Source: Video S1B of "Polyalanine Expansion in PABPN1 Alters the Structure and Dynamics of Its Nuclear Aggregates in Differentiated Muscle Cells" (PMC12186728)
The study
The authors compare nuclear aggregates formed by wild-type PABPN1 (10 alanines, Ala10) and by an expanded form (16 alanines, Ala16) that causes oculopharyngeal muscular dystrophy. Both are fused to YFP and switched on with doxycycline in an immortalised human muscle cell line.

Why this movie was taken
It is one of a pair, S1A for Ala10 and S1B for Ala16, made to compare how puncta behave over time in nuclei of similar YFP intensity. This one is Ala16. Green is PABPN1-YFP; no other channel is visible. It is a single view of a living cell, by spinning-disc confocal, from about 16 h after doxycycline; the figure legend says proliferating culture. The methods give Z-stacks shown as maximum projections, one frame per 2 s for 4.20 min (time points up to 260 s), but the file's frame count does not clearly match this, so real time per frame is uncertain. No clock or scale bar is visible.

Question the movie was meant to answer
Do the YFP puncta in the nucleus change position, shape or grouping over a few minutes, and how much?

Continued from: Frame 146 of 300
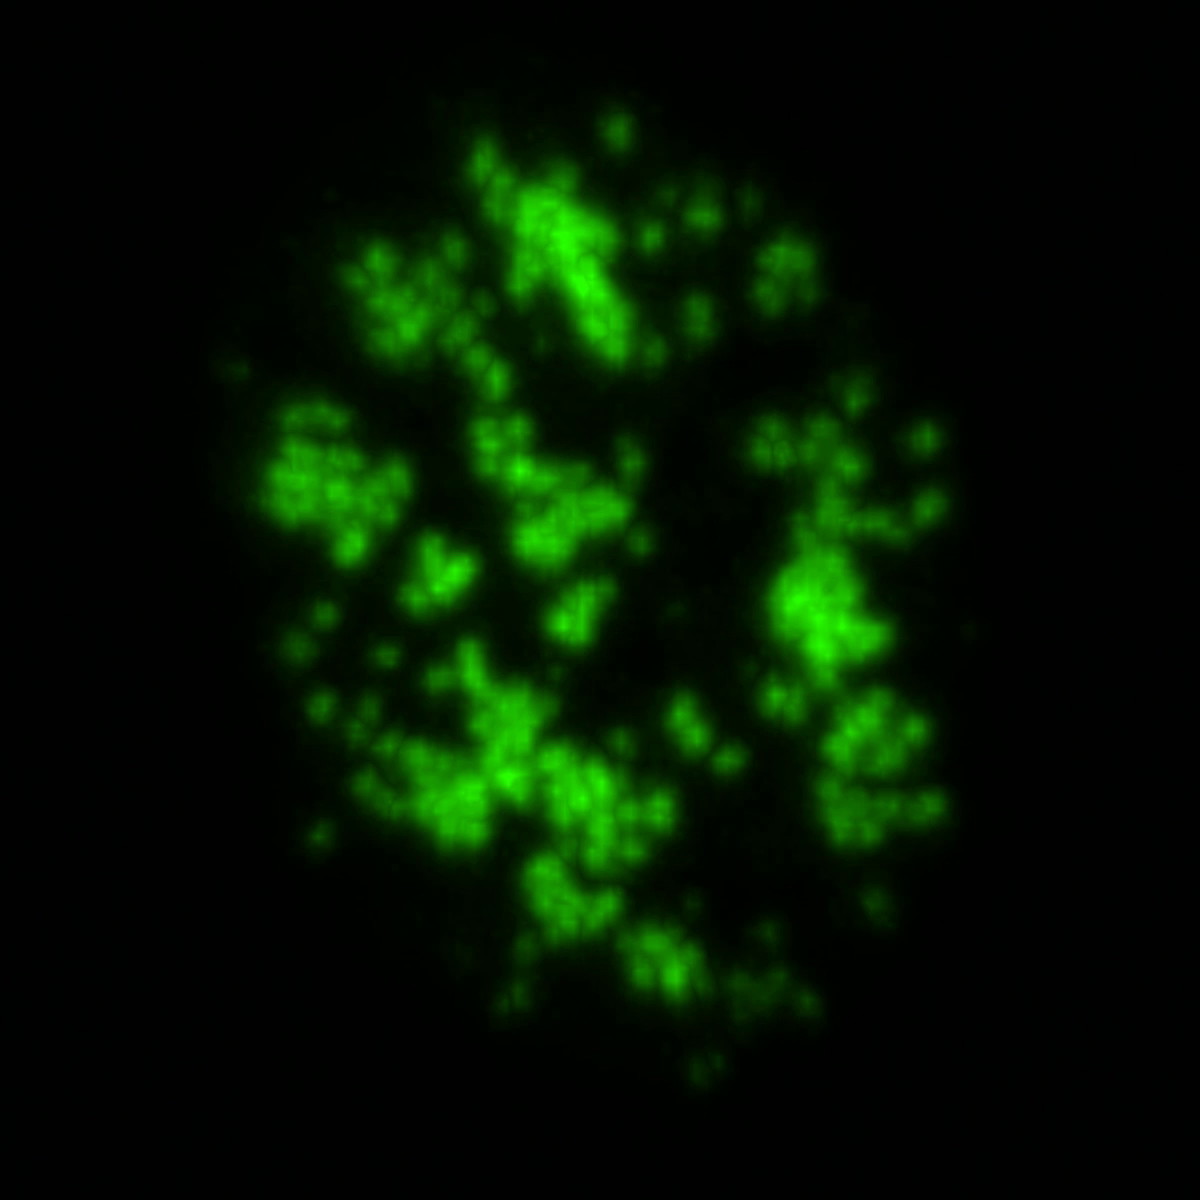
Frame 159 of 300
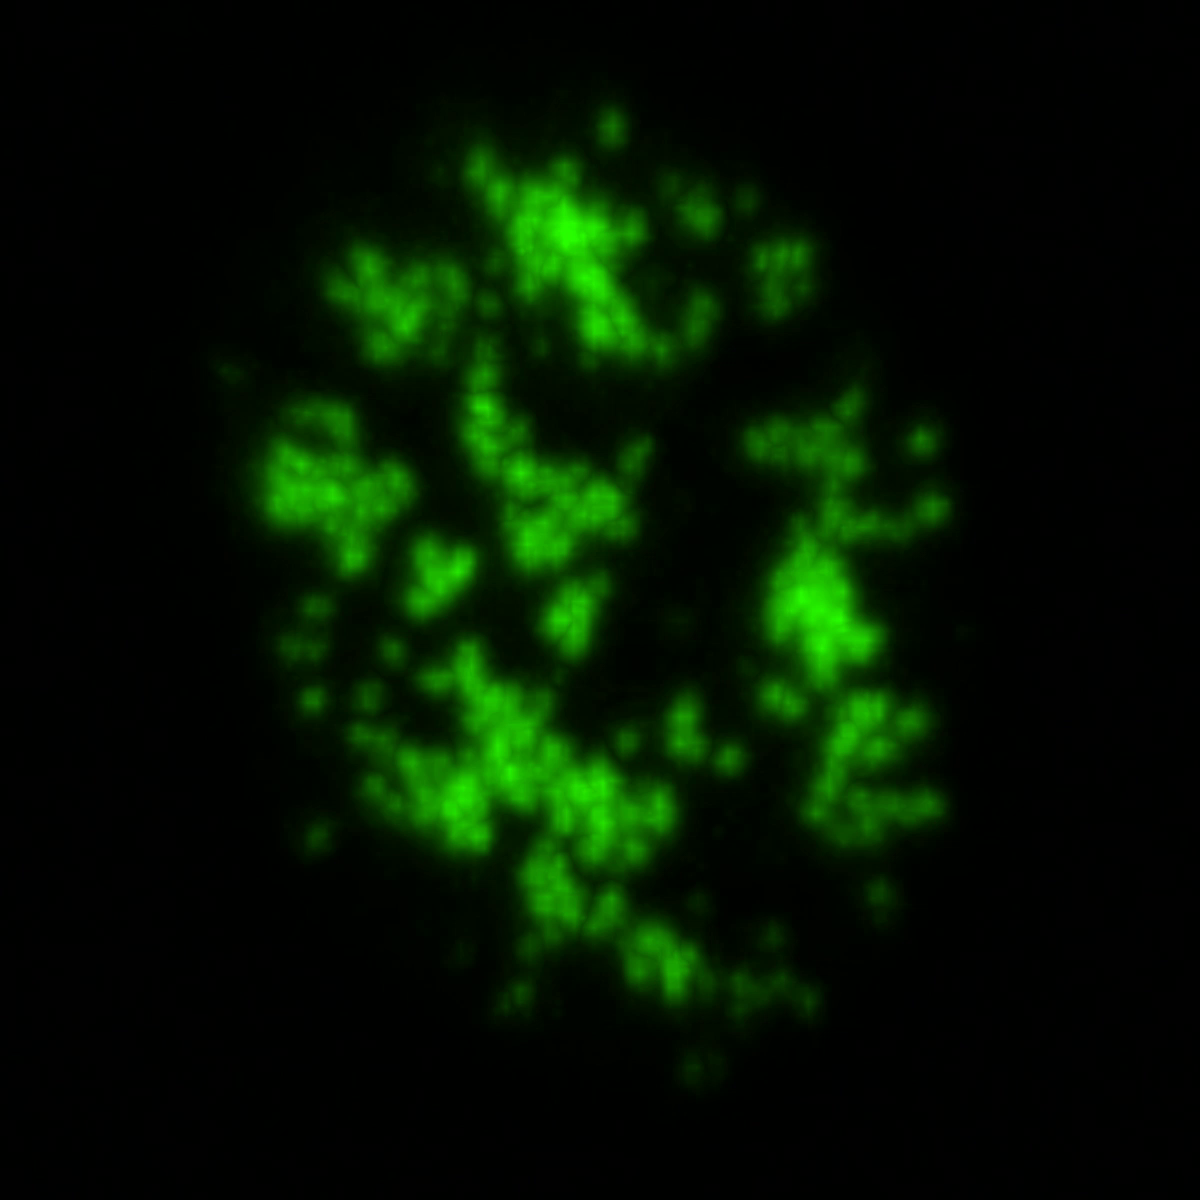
The Ala16 assemblies soon undo the handover: within a few images the chain's end punctum and its beads line up again with the stub and pack into one tapered strand leading toward the cluster up and to the left. As this strand forms, a narrow dark seam opens at its base, where the signal drops to about 60% of that in the adjoining puncta without being lost. The base then draws close to the central cluster again and the far tip pulls away. The base is therefore probably another contact that can loosen, though tilting in depth could make such a seam.

The largest opening is in the left-edge cluster: its upper lobe lifts clear as a short, slanting rod across a wider gap than in the earlier split, then comes back as an arch resting on the body. The uppermost cluster's hook also regains its neighbouring punctum. Elsewhere, the two lower clusters opposite join along their inner side, while a lobe splits from a cluster near the bottom. Gains and losses still balance without rounding, favouring reversible adhesion.

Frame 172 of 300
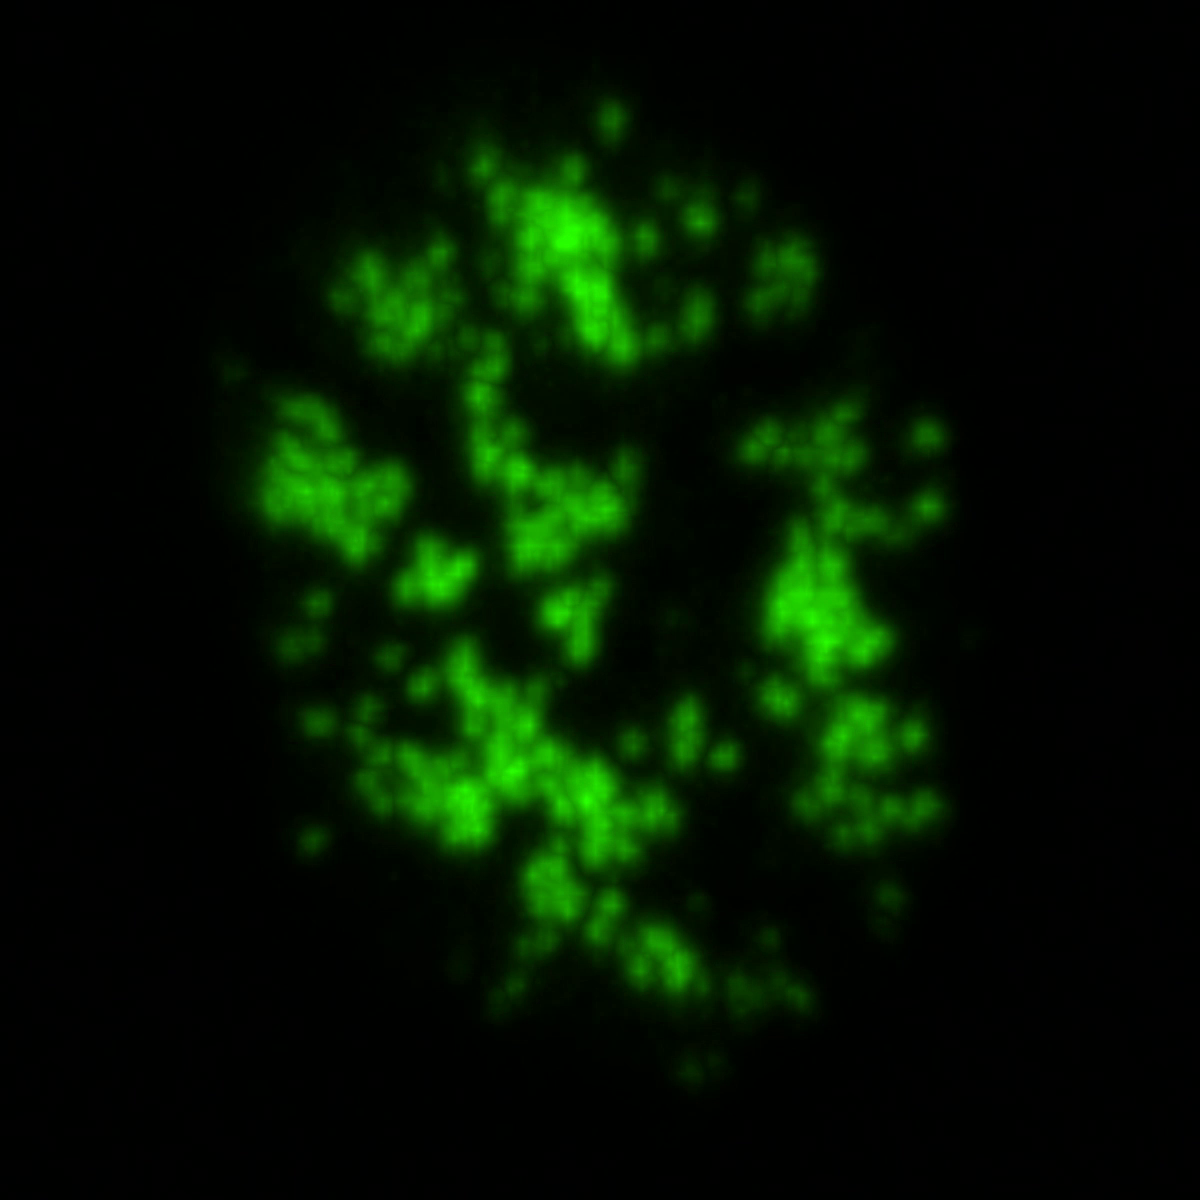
The Ala16 assemblies keep swapping weak contacts, and this interval loosens more margins than it joins. The chain stays on the central cluster throughout, while its tip first sends dim beads toward the cluster up and to the left, then swings toward the uppermost cluster and ends as a curved string of distinct puncta. The base seam, still faint at first, closes further and does not widen again, so that contact can loosen but outlasts those at the tip.

The uppermost cluster sheds a punctum from its flank, and its hook opens again. The cluster up and to the left loses its arched arm, which breaks into puncta that partly regroup as a short horn. On the opposite side, the two lower clusters lose their smooth inner join but still touch. The left-edge lobe lifts off its body once more as a short rod, then packs back onto it as a curved arch, so the same neck opens and closes repeatedly. Puncta probably keep their identity through these exchanges because adhesion joins surfaces without mixing contents, although movement in depth could mimic individual gaps.

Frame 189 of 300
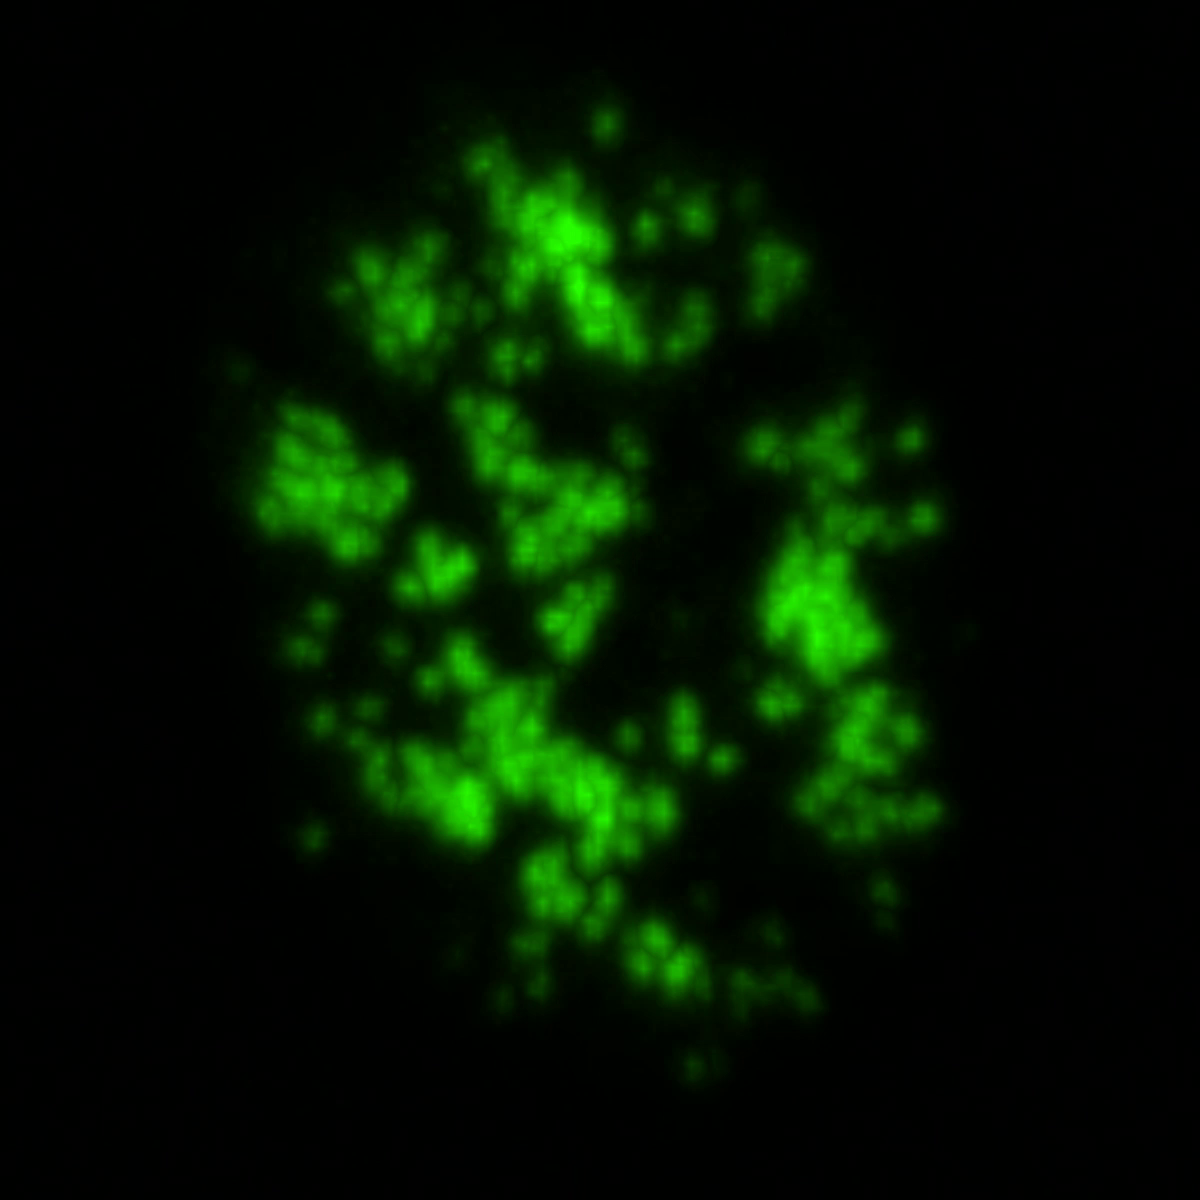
The Ala16 chain sheds its end again, this time toward no particular partner. The chain first straightens and tapers, then its tip bends toward the uppermost cluster. The strand parts below that bend, and the freed piece lies crosswise before settling as a small pair of puncta between three clusters, joined to none. The remaining chain gathers into a broad, blunt stub whose base holds. Bending probably strains the weakest contact until it gives, and the nearby chromatin keeps the fragment from travelling far.

The central cluster's upper horn also separates early and remains a dim, detached punctum. In the lower nucleus, the upward arm of the joined clusters pinches at its neck, and a cluster near the bottom opens into distinct puncta. The uppermost cluster, by contrast, gains an arm as an outlying punctum joins its shoulder. Grain survives throughout, so these exchanges still favour reversible adhesion over liquid-like fusion, although tilting in depth could exaggerate some gaps.

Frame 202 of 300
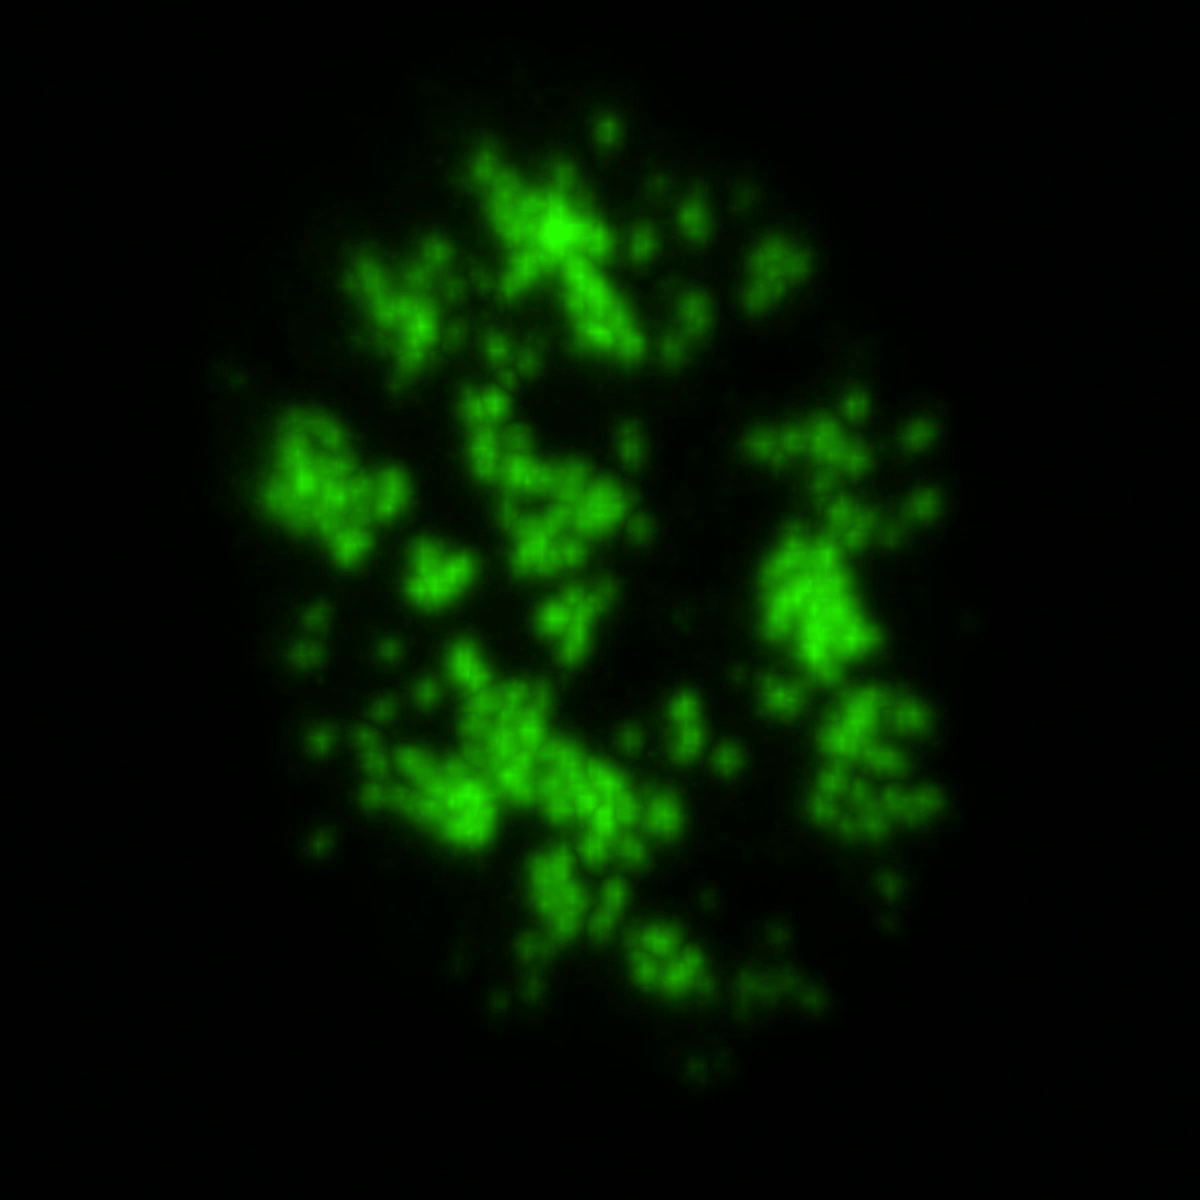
The freed Ala16 fragment gives a small natural test of fusion, and its puncta do not stay merged. The pair shed from the chain draws together into one compact, rounded body, then opens into several dimmer puncta, some trailing toward the chain's tip. Apparent rounding can therefore be close packing, although units overlapping in depth would look similar. The chain meanwhile narrows to a taper, then bends and ends as distinct beads, its base still on the central cluster.

Elsewhere, the small cluster between the central and left-edge clusters pulls its side lobe back into a compact wedge, and the cluster near the bottom that had opened packs together again. The central cluster loses a punctum from its outer flank, and its inner slit opens, then partly narrows. The cluster up and to the left draws out into a slanting taper as its side arm loosens. Reversible adhesion, probably driven by thermal and chromatin motion, still fits best.

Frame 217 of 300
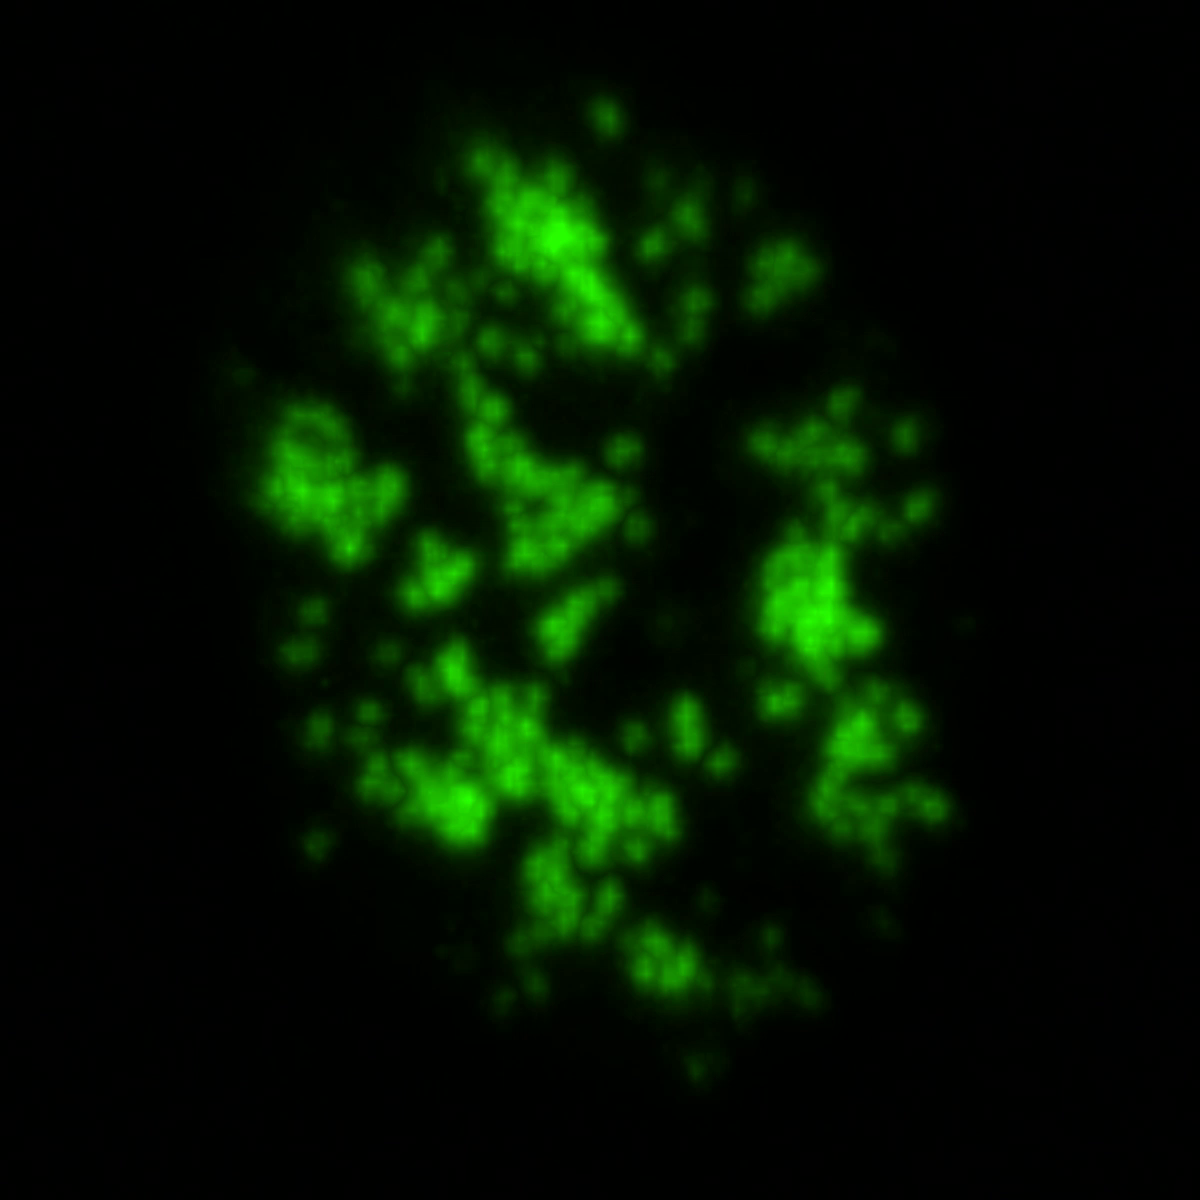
The Ala16 chain rebuilds a tip without taking back the puncta it shed. It first broadens into a blunt head, then extends a narrow, dimmer strand toward the cluster up and to the left, ending as a taper with its base still on the central cluster. The shed puncta stay beside it as a loose pair, so the new tip probably comes from rearranged puncta of the chain or from units moving up in depth.

The uppermost cluster draws in its side arm and lines up with its lower tail as one slanting body, while the small cluster beneath the central one closes from a branched shape into a slanted rod. Elsewhere packing loosens: the left-edge cluster's upper lobe opens into a clearer loop, and the lowest cluster on the opposite side spreads apart. Compaction and opening at the same time suggest local jostling of adhesive puncta rather than nucleus-wide coarsening, although tilting could alter individual outlines.

